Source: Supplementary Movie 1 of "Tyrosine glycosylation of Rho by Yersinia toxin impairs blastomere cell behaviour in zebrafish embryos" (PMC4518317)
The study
The authors examine Afp18, a toxin protein of the fish pathogen Yersinia ruckeri. They express its glycosyltransferase domain (Afp18G) in early zebrafish embryos and study how cells behave.

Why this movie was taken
It compares living blastomeres of embryos injected with mRNA for Afp18G (right column) or for Afp18G NxN, a mutant without enzyme activity used as control (left column). The upper row is transmitted light (DIC); the lower row is fluorescence of the same fields. Lifeact-GFP (green) labels filamentous actin and H2B-dsRed (red) labels nuclei and chromosomes. Confocal stacks (total depth 5 µm) of the blastoderm, animal view, were taken every 2.1 min for about 60 min; the printed clock reads minutes:seconds. Scale bar 20 µm. The asterisk marks one dividing cell in the Afp18G embryo as an example to follow. The related figure was taken at dome stage (about 4.3 h after fertilization); the movie caption itself gives no stage.

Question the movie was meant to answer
How do the actin cytoskeleton, the chromosomes and cell division behave over time in blastomeres with the active domain, compared with the inactive control?

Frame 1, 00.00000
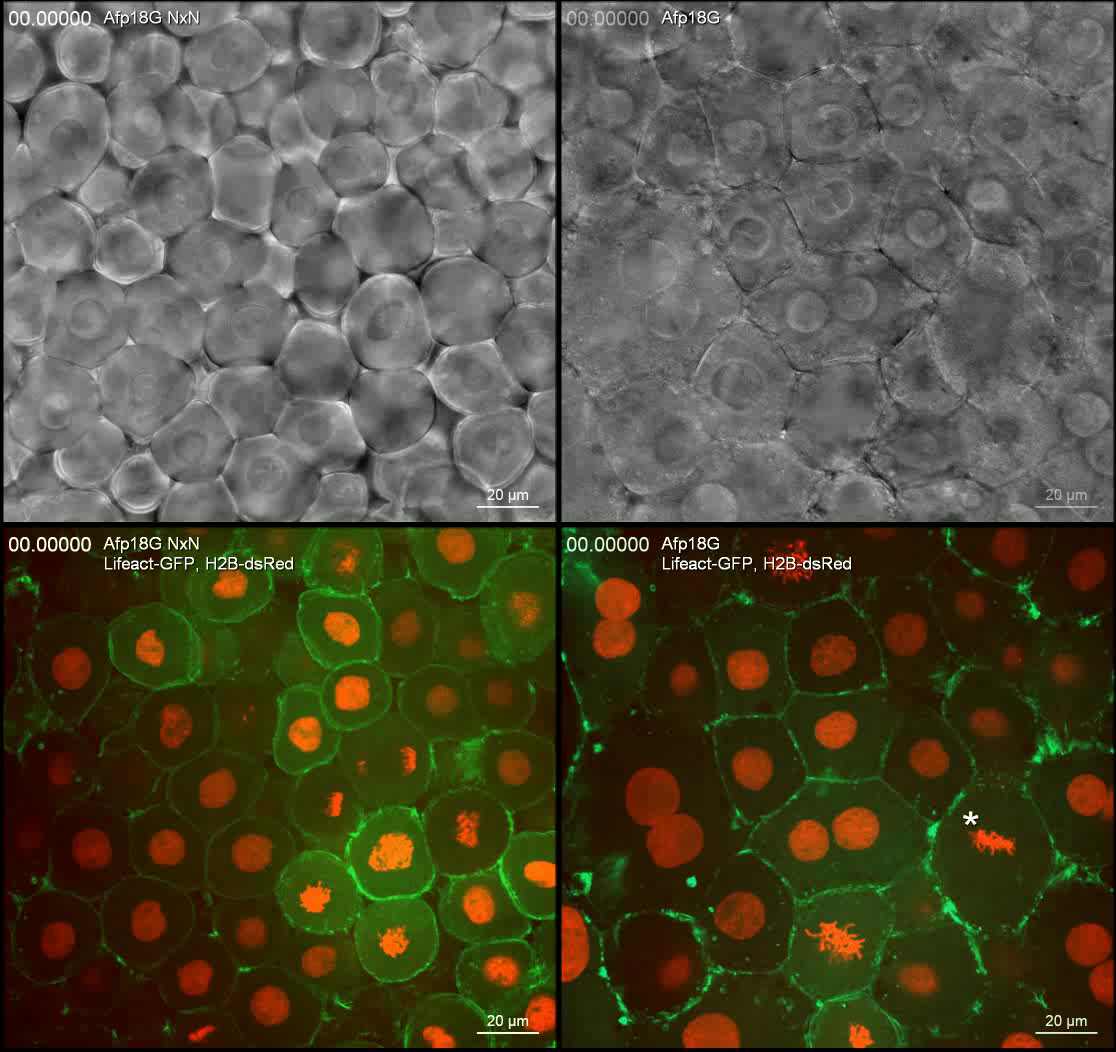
These are blastomeres of the early zebrafish blastoderm, which divide rapidly. Normally, a cortex of actin and myosin under each membrane gives the cell tension and rounds it up. After a spindle separates the chromosomes, RhoA at the equator drives a contractile ring that cuts the cell in two. Related glycosylating toxins inactivate Rho-family GTPases, so Afp18G probably strikes this pathway; the enzyme-dead NxN domain tests whether catalysis is needed.

Control blastomeres are rounded and mostly have one nucleus each, with Lifeact-GFP tracing a thin, nearly continuous cortex. Their divisions are not synchronous: interphase nuclei lie beside condensing chromosomes, metaphase plates and one cell with two separated chromosome sets. Differences in brightness between cells probably reflect uneven reporter inheritance.

Afp18G blastomeres are already altered. Many are larger, flatter and polygonal, and their actin is broken into patches and clumps along the borders, suggesting a poorly tensioned cortex. A central cell encloses two nuclei with no actin boundary between them, and other nuclei lie in touching pairs. Earlier failed cytokinesis is the likely cause, though a still image cannot exclude fusion. Mitotic entry persists: the asterisked cell has condensed, roughly aligned chromosomes, so the question is whether it can segregate them and then cleave.

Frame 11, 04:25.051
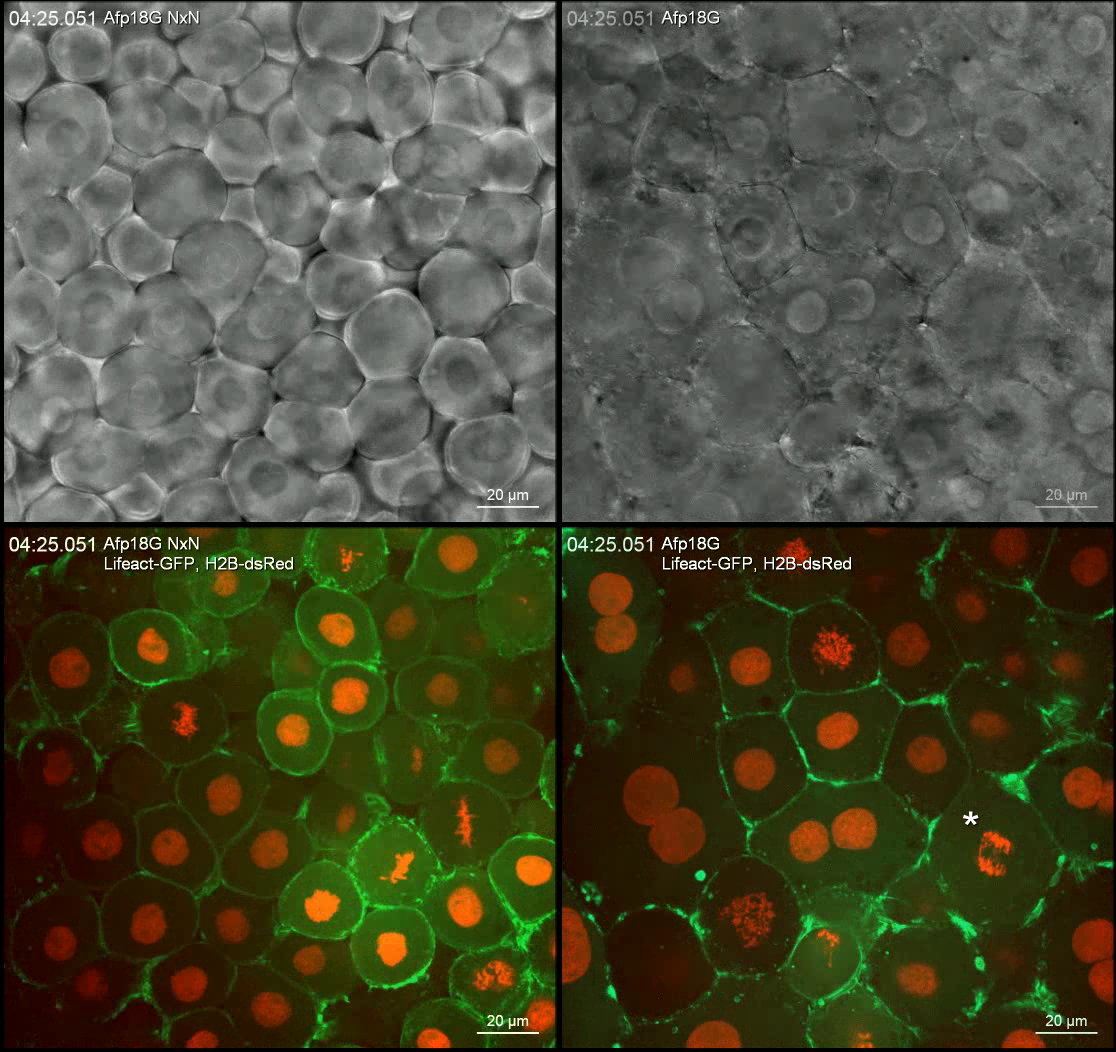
Active Afp18G leaves the chromosome cycle running. The asterisked cell still had a single plate at 2:12 and has now split it into two facing chromosome sets, so its spindle could attach the chromatids and pull them apart, with anaphase beginning within about two minutes. Lifeact-GFP shows no equatorial band or ingression there yet, but it is too early to call failure: in a normal cell the furrow follows anaphase. Two other Afp18G cells have entered mitosis, their nuclei resolving into condensed chromosomes.

Cortical contraction is not lost everywhere. In the cell below the central binucleate one, a ring-shaped chromosome figure at 2:12 has mostly left the section, while Lifeact-GFP closes into a round rim about 22 µm across inside the former polygon. As that figure looked like a plate seen end-on, the rim may be an equatorial ring in a cell dividing along the viewing axis, or mitotic rounding.

Control cells advance similarly. One has tightened scattered chromosomes into a plate, and a brighter neighbour is doing so within an actin-rich cortex. Two adjacent cells whose chromatin was ragged now have smoother, compact nuclei, so they were probably sisters leaving mitosis. Any Afp18G defect therefore probably lies downstream, in cortical actin and cleavage.

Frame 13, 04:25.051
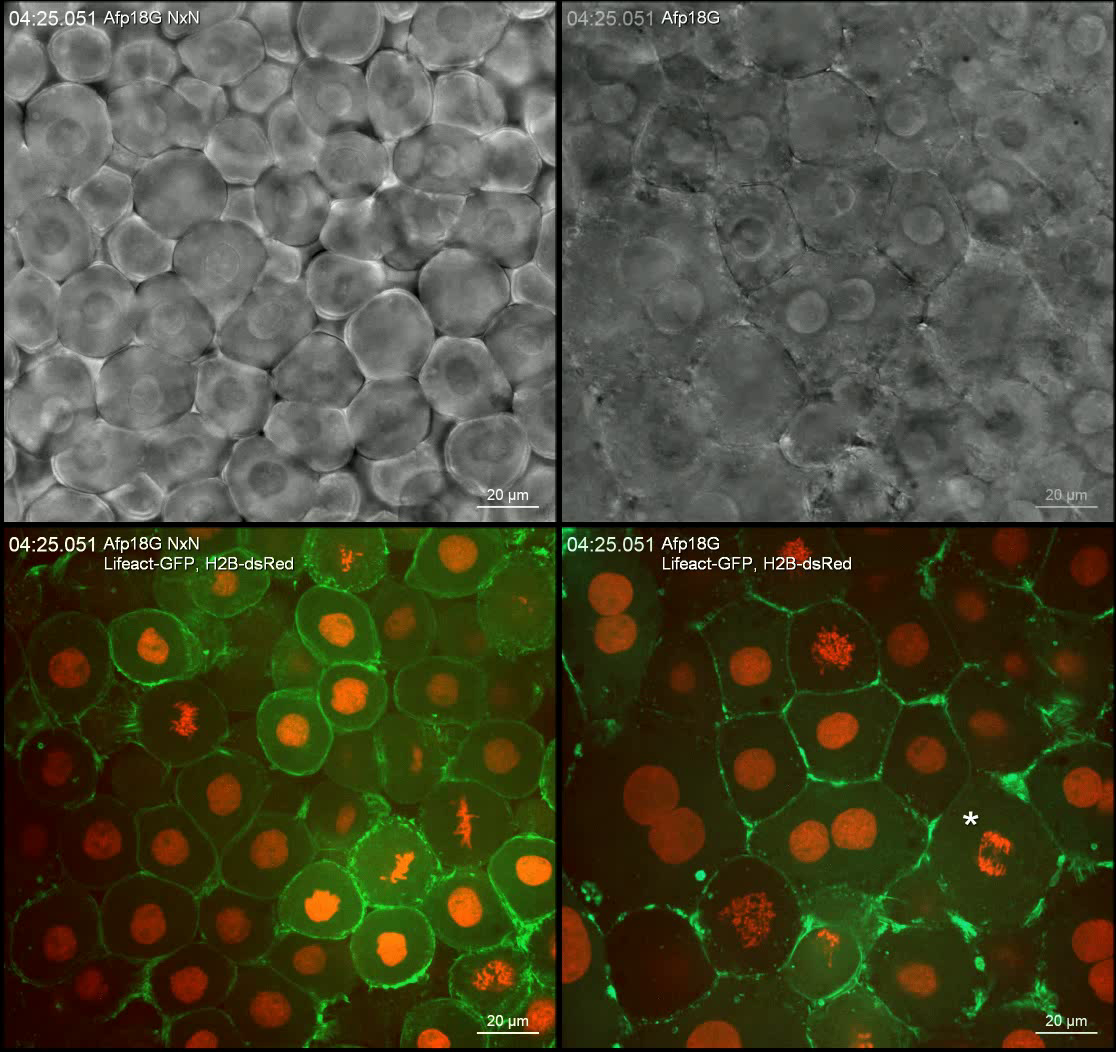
No biological time has passed: the printed clock still reads 4:25, and every nucleus, chromosome set and actin border is the same as before, so this is the same time point held on screen. The unchanged anaphase in the asterisked Afp18G cell is therefore not evidence of an arrested spindle, and its missing furrow is not yet evidence of failed cytokinesis. The control metaphase plates are equally uninformative about mitotic timing here.

The open question remains whether the asterisked cell, having begun to separate its chromosomes, can build a contractile ring between them. If Afp18G blocks the RhoA pathway, as I suspect, the two sets should move apart and re-form nuclei within one undivided cytoplasm, like the pair in the central binucleate cell. An equatorial actin band with ingression would argue against that.

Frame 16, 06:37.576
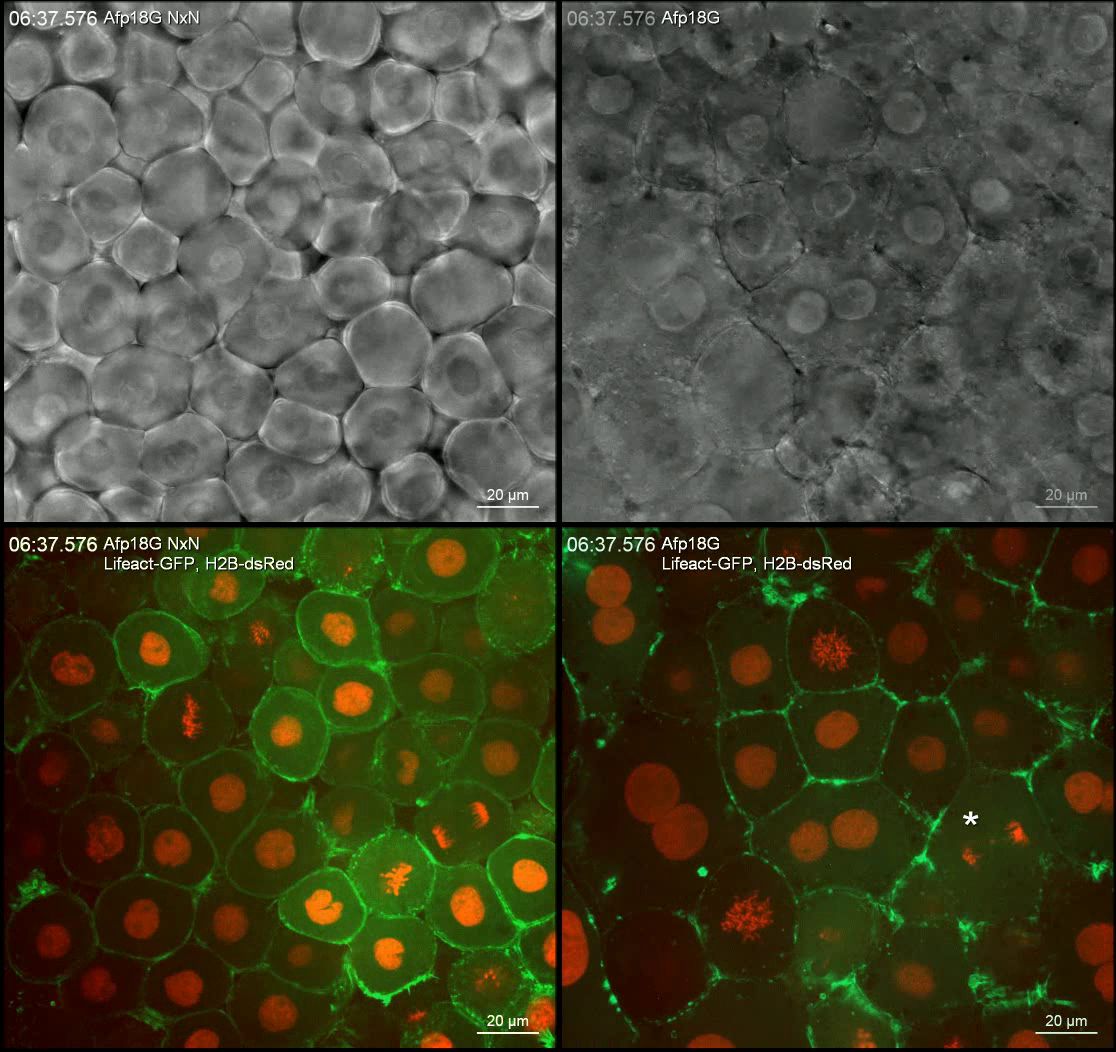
The active domain leaves anaphase working: the asterisked Afp18G cell has carried its two chromosome sets to about 18 µm apart as compact masses, so its spindle can still elongate and pull. Lifeact-GFP shows neither an equatorial band nor ingression between them. That fits a missing RhoA signal to the cortex, but the best control, a cell that went from plate to sets about 15 µm apart within this interval, has no clear furrow yet either. The next few minutes are the real test.

The round actin rim in the cell below the central binucleate one has already gone, leaving only faint chromatin in a polygonal profile, while a cell at the upper margin shows a similar rim as its own chromosomes fade. Such rims can therefore form with the active domain but are short-lived. Two other Afp18G cells have gathered scattered chromosomes into tighter rosettes, probably plates seen along the spindle axis, so congression also works. Actin clumps at the borders turn over quickly: the one beside the asterisked cell has largely gone while another has appeared above the upper mitotic cell, though shifts in depth may contribute.

Two control nuclei are now coarsely textured, probably entering mitosis.

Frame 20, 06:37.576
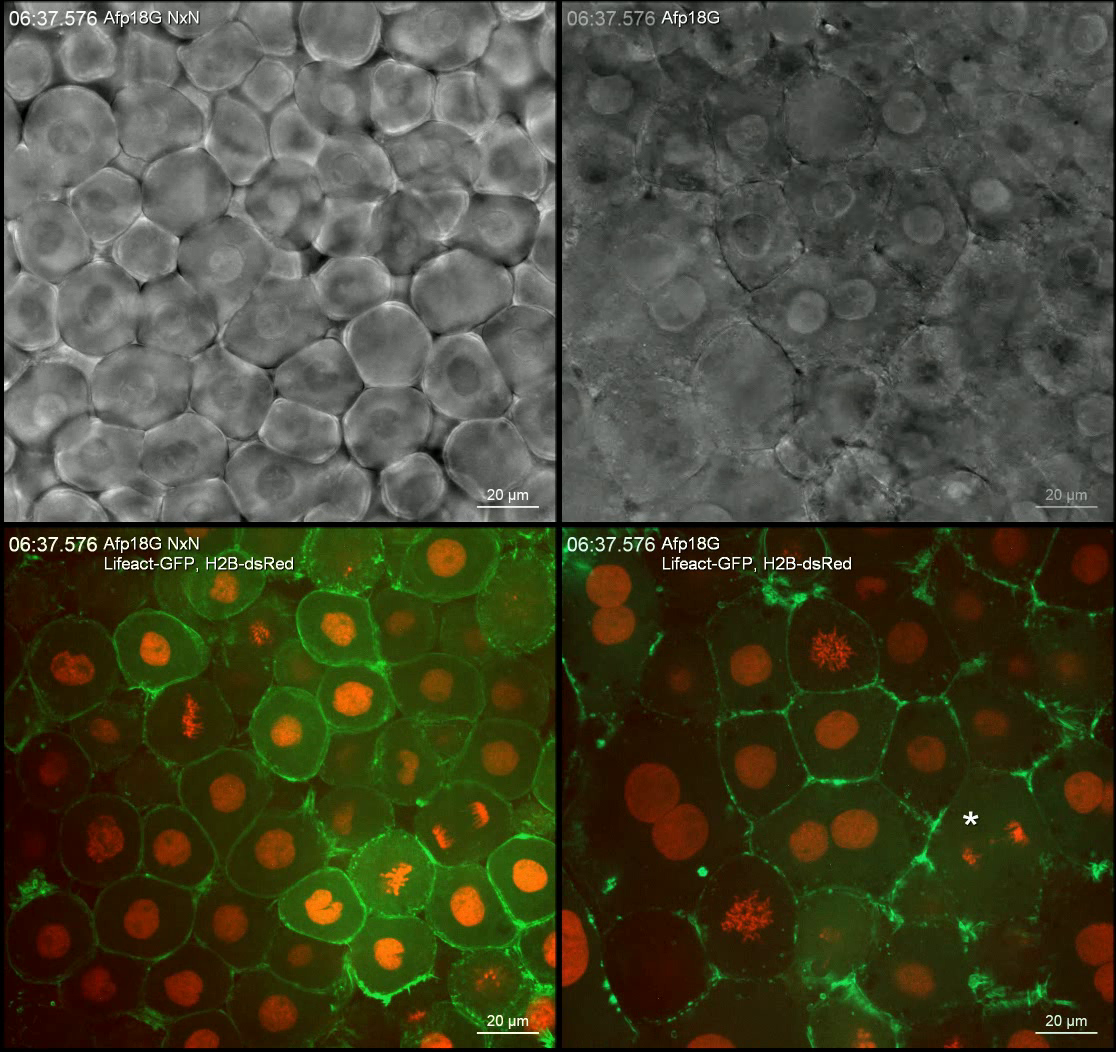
The blastomeres have not moved on: the clock still reads 6:37, and every chromosome set, nucleus and actin border is unchanged, so this is the same time point held on screen. The persistence of the Afp18G rosettes, the control plates and the actin clumps therefore says nothing about mitotic arrest or actin stability.

The held moment does give a fair comparison. The asterisked Afp18G cell has separated its chromosome sets by about 18 µm and the control anaphase cell by about 15 µm, so spindle elongation looks intact with enzyme activity, at least in these two cells. Neither has a clear furrow in this optical section. If Afp18G blocks RhoA signalling to the cortex, as I suspect, the two should diverge next: the control cell should ingress between its sets, while the asterisked cell re-forms two nuclei in one cytoplasm.

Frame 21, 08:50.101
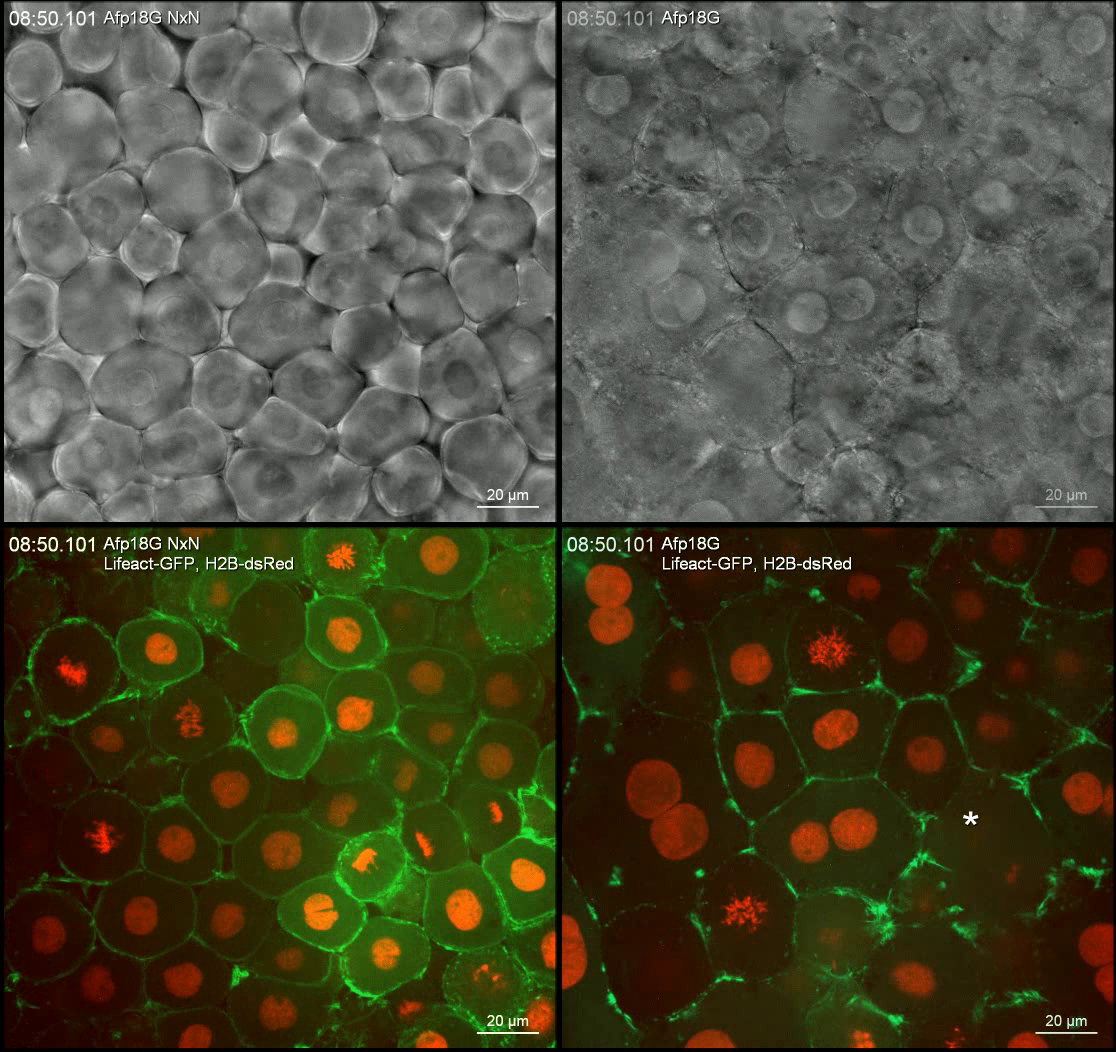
The divergence I was looking for may be starting. The control anaphase cell has carried its chromosome sets from about 15 to 25 µm apart, and in DIC what was one large cell is now two rounded bodies with a border between them, so it probably built and closed most of a contractile ring within about two minutes, although Lifeact-GFP shows no bright ring here. A brighter control cell shows more of the machinery: it was at metaphase and about 29 µm across, and is now a rounder body of about 23 µm, roughly half the volume if spherical. Its chromosome arms trail toward a thick actin band, beyond which lies a paler profile without visible chromatin. It probably cleaved obliquely, with its sister mostly out of focus.

The asterisked Afp18G cell shows no actin band or ingression where its sets separated, and DIC shows no new border. But its chromosomes are now only faint traces, probably because they moved out of the imaged depth. A furrow could be missed too, so failed cytokinesis is likely but not yet proven. Actin still gathers in clumps at neighbouring borders.

The two coarsely textured control nuclei did enter mitosis: their chromosomes have condensed and the nuclear outlines have vanished. Both Afp18G rosettes remain before anaphase.

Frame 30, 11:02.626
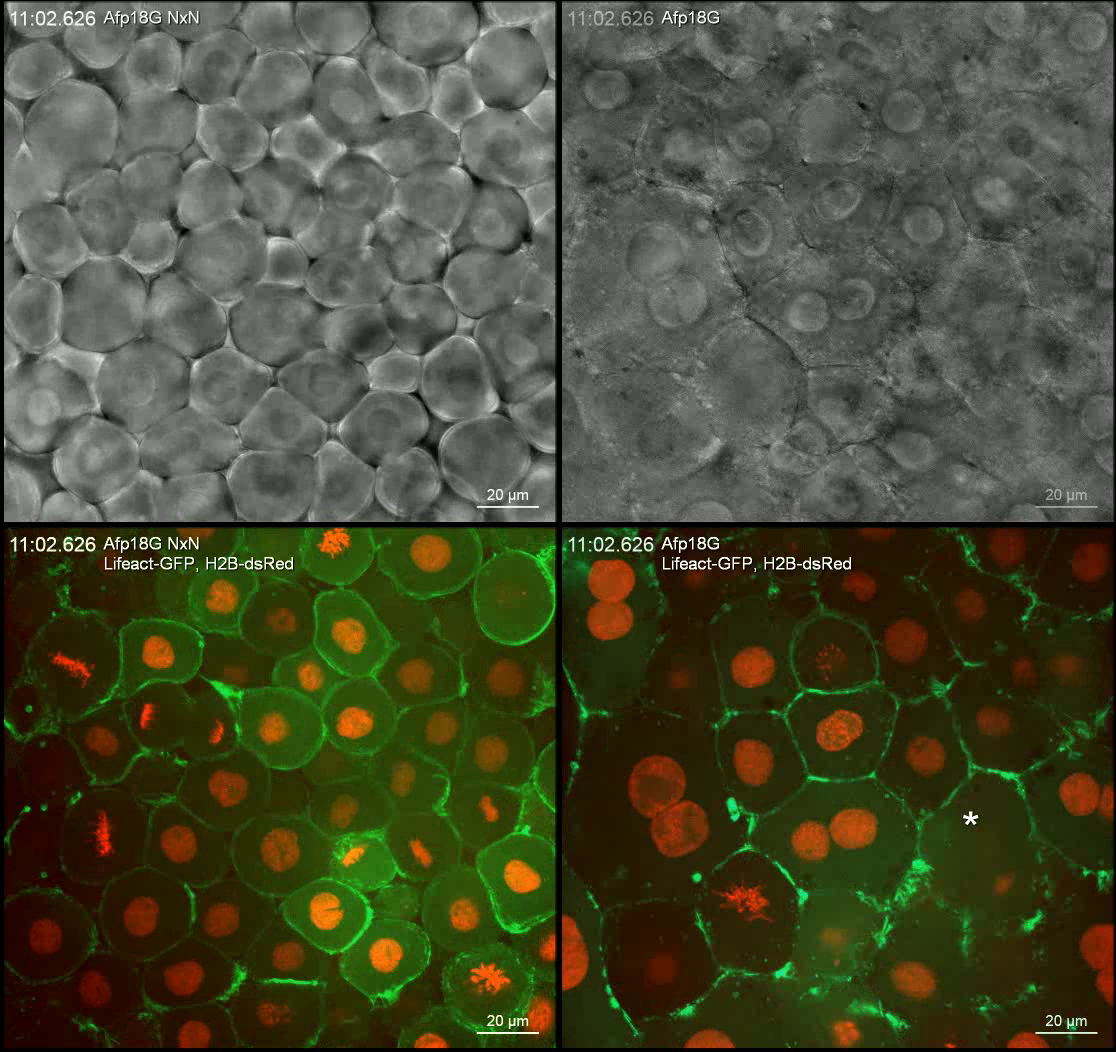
A second control blastomere has gone from an unseparated chromosome figure to two sets about 23 µm apart in one 2.1 min interval, and it is caught during cleavage. An actin-tipped indentation bites in from each side between two rounded lobes, and the two do not yet meet. Ingression therefore follows anaphase almost at once, which fits a contractile ring pulling on a tensioned cortex.

The asterisked Afp18G cell still has no actin border crossing it, now three intervals after its chromosomes parted. Actin instead outlines its perimeter and gathers in tufts at its lower border. Only one faint chromatin mass is visible, so failed cytokinesis remains probable, not proven.

The upper mitotic Afp18G cell has gained a rounder, more continuous actin ring as its chromosomes dim, as two other Afp18G cells did at 4:25 and 6:37. The active domain has therefore not abolished cortical actin assembly. The dimming may be anaphase along the viewing axis or a shift in depth. The cell just below has coarsened its chromatin and is probably entering prophase, while the lower rosette remains before anaphase.

